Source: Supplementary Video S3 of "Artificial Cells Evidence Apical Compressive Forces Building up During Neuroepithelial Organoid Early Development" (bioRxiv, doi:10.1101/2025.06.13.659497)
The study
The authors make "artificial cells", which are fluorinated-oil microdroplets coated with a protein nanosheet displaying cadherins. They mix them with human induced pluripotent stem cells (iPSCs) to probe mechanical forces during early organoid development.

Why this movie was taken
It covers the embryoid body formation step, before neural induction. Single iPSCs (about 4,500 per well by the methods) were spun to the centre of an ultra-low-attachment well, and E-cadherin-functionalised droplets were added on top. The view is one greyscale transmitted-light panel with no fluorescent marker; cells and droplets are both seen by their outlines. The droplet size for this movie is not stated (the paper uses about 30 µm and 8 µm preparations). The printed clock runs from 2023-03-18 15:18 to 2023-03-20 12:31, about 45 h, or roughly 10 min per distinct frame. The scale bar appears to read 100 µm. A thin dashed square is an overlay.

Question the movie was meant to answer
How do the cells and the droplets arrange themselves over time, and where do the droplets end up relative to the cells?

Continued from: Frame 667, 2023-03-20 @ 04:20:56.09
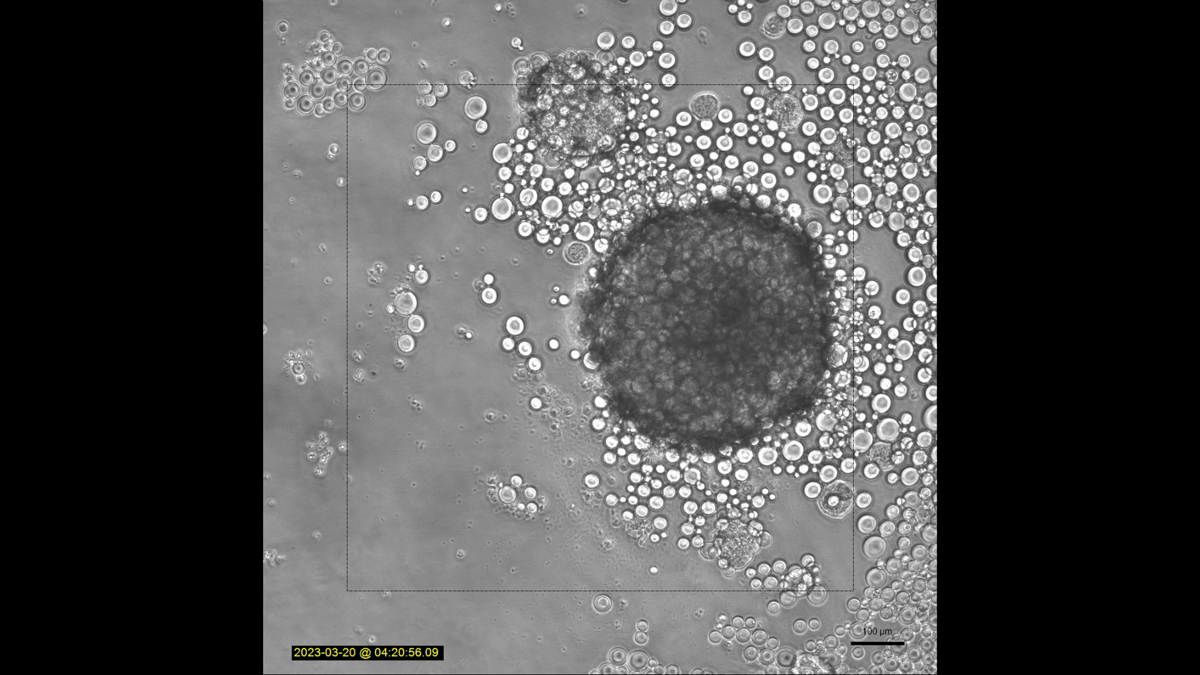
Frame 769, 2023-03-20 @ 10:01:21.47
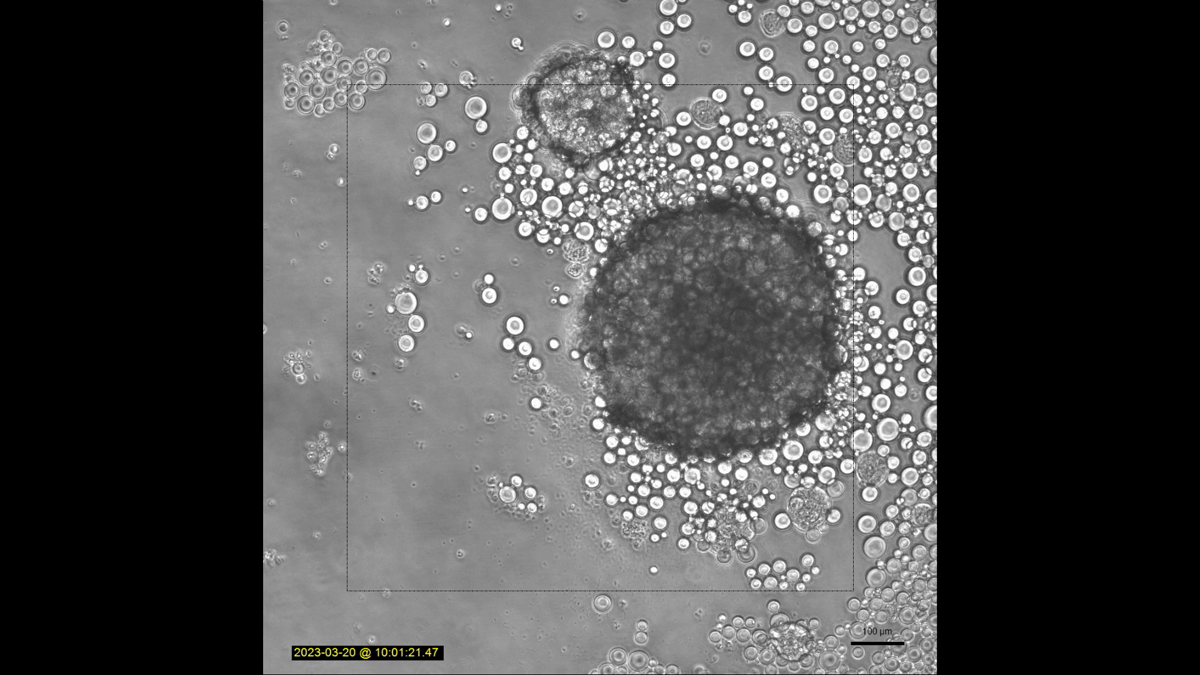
The iPSC aggregates keep growing and tightening, while small cell groups carry some droplets along and leave others behind. The main embryoid body widens from roughly 475 to 490 µm, mostly on its right, probably through division with some flattening. Bordering droplets largely hold their places, so the tissue is still reaching and partly covering them rather than recruiting them.

The upper lobe compacts again over several hours: a dark edge forms first along its left, then closes around a round mass about 200 µm wide. A pale fringe remains outside at the upper left, perhaps poorly attached cells. Droplet-like spheres stay throughout its outline, at unresolved depth.

At the lower right, a cell group leaves a raft of droplets at about 07:00 and within 80 minutes travels some 135 µm to the group with the central droplet. At least two full-sized droplets travel with it while the rest of the raft stays still, which favours selective attachment over flow. The two groups become one round mass within about an hour, consistent with cell–cell fusion. The central droplet shifts off-centre and fades, but a round outline remains inside the fused mass, so it was probably retained and covered by cells rather than released.

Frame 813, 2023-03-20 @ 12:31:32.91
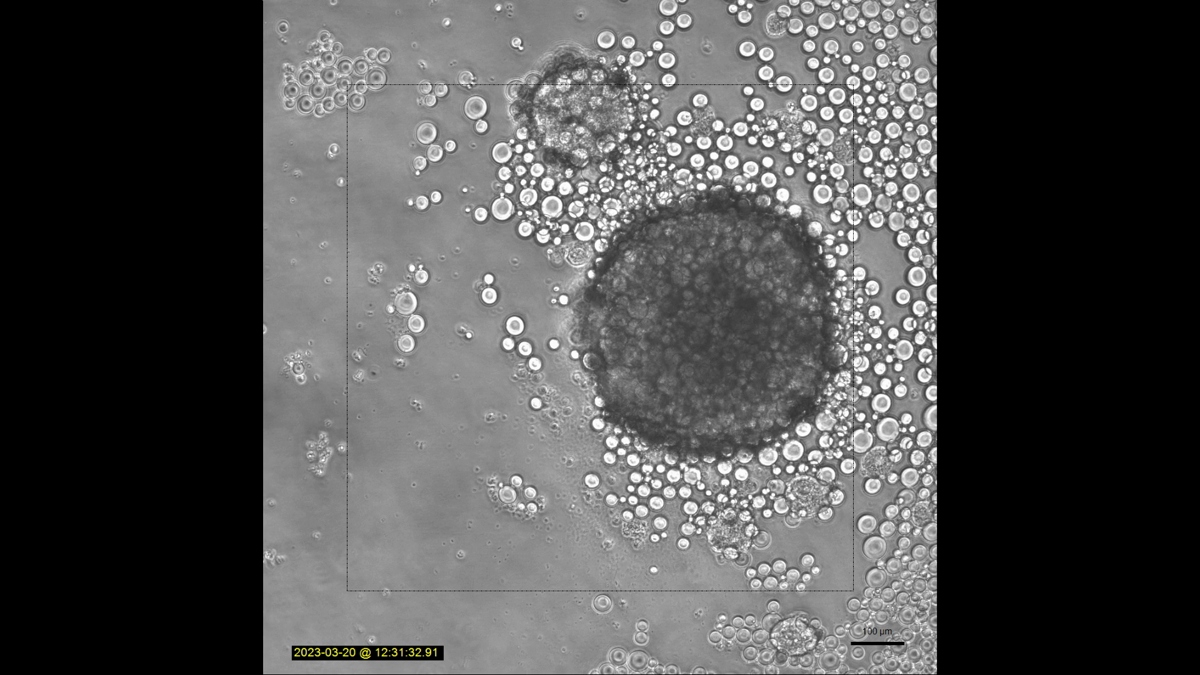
The main embryoid body is still spreading slowly, probably through division with some flattening. Its left flank advances by 10–15 µm and its mean diameter reaches about 505 µm, while bordering droplets stay put. Some of those at the left and top now show only a bright crescent, as tissue spreads over droplets that have not moved.

The upper lobe has again failed to hold its compaction. Its smooth dark boundary opens along the lower side from about 11:11 and becomes ragged, leaving the droplet-like spheres distinct. Repeated tightening and loosening suggests fluctuating cell tension working against many non-contractile inclusions, although poor cell health could contribute.

A round cell group above the main body loses its outline late in the interval, and a neighbouring droplet ends about 35 µm closer to the lobe, consistent with cells spreading and tugging on it. The newly fused lower-right group also loosens, with a faint round outline still inside it, while the lowest one rounds up.

By the end, the droplets visibly form a bed and rim around a cohesive tissue. Droplet-sized outlines throughout the core leave incorporation plausible, but this projection cannot distinguish embedded droplets from those above or below, nor isolate E-cadherin's role.

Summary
Human iPSCs aggregate as E-cadherin contacts spread and couple contractile actomyosin between cells; this is known biology, with neither molecule labelled here. From 15:18 on 18 March, a loose sheet over 1 mm wide shortened within minutes, split at a droplet-lined cleft, and darkened as cells probably stacked. By about 20:28 the main mass was a rounded embryoid body roughly 420 µm across. Droplets, lacking a cortex, were passive: some rode in with cells, while others were left behind by the retreating margin, including one towed about 250 µm over 70 minutes and then dropped. The main body stayed at its smallest until about 03:00 on 19 March, then grew steadily by about 2.5 µm per hour to a mean diameter of about 505 µm by 12:31 on 20 March, probably through division plus some flattening. Its edge reached and partly covered stationary droplets rather than drawing them in. Meanwhile, the upper lobe repeatedly tightened and loosened among droplet-like spheres, and small cell groups moved, merged, and carried or abandoned droplets.

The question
Partly answered. The arrangement is clear: cells gather into a cohesive tissue, and visible droplets end as a rim and surrounding bed. At 15:18 and 16:48 droplets are scattered through the cells; by 18:58 many fringe the mass, and that fringe persists at 11:09 and 12:31. Some rim droplets are attached, since they travel with the tissue while neighbours stay still. Surface placement fits work in mouse embryoid bodies, where less adhesive cells envelop more adhesive ones [PMC3925315], but adhesive RGD-coated beads can also be built into their interior [PMC4264692]. Here one small group kept a droplet within its outline from 16:50 on 19 March through its own wandering and a fusion the next morning, so cells can probably hold droplets. In the main body the fate of internal droplets is not settled. Droplet-sized outlines across the core at 12:31 make incorporation plausible. So does the same paper's later-stage movie of a droplet-seeded organoid, which shows round outlines within the body with no bed around it, while its movie of an unseeded organoid does not. Projection still cannot separate embedded droplets from those above or below. Without bare or non-adhesive droplets, E-cadherin's role is also untested.

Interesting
First, the sheet contracted asymmetrically: its left edge travelled several hundred micrometres while the droplet-packed right moved less than about 100 µm. Packed droplets might anchor or jam that side, though well shape or uneven cell coverage could explain it. The asymmetry is clear; the cause is a guess. Test by moving the droplet-rich side and comparing bare droplets.

Second, the upper lobe tightened (about 11:09 on 19 March), loosened, tightened again by 10:01 on 20 March, then reopened. Non-contractile inclusions may make compaction unstable, or cell health may fluctuate. I am confident of the shape changes, not the mechanism. Test with myosin and viability reporters, varied droplet fractions, and low-dose blebbistatin.

Third, a droplet separated from the main mass by a visible gap moved about 45 µm inward between 18:28 and 18:38 on 18 March while its neighbour stayed put. A thin process or tether could retrieve it; local flow is less likely but possible. Confidence is moderate. Test with membrane-labelled cells, fluorescent droplets, fast confocal imaging, and E-cadherin blocking.

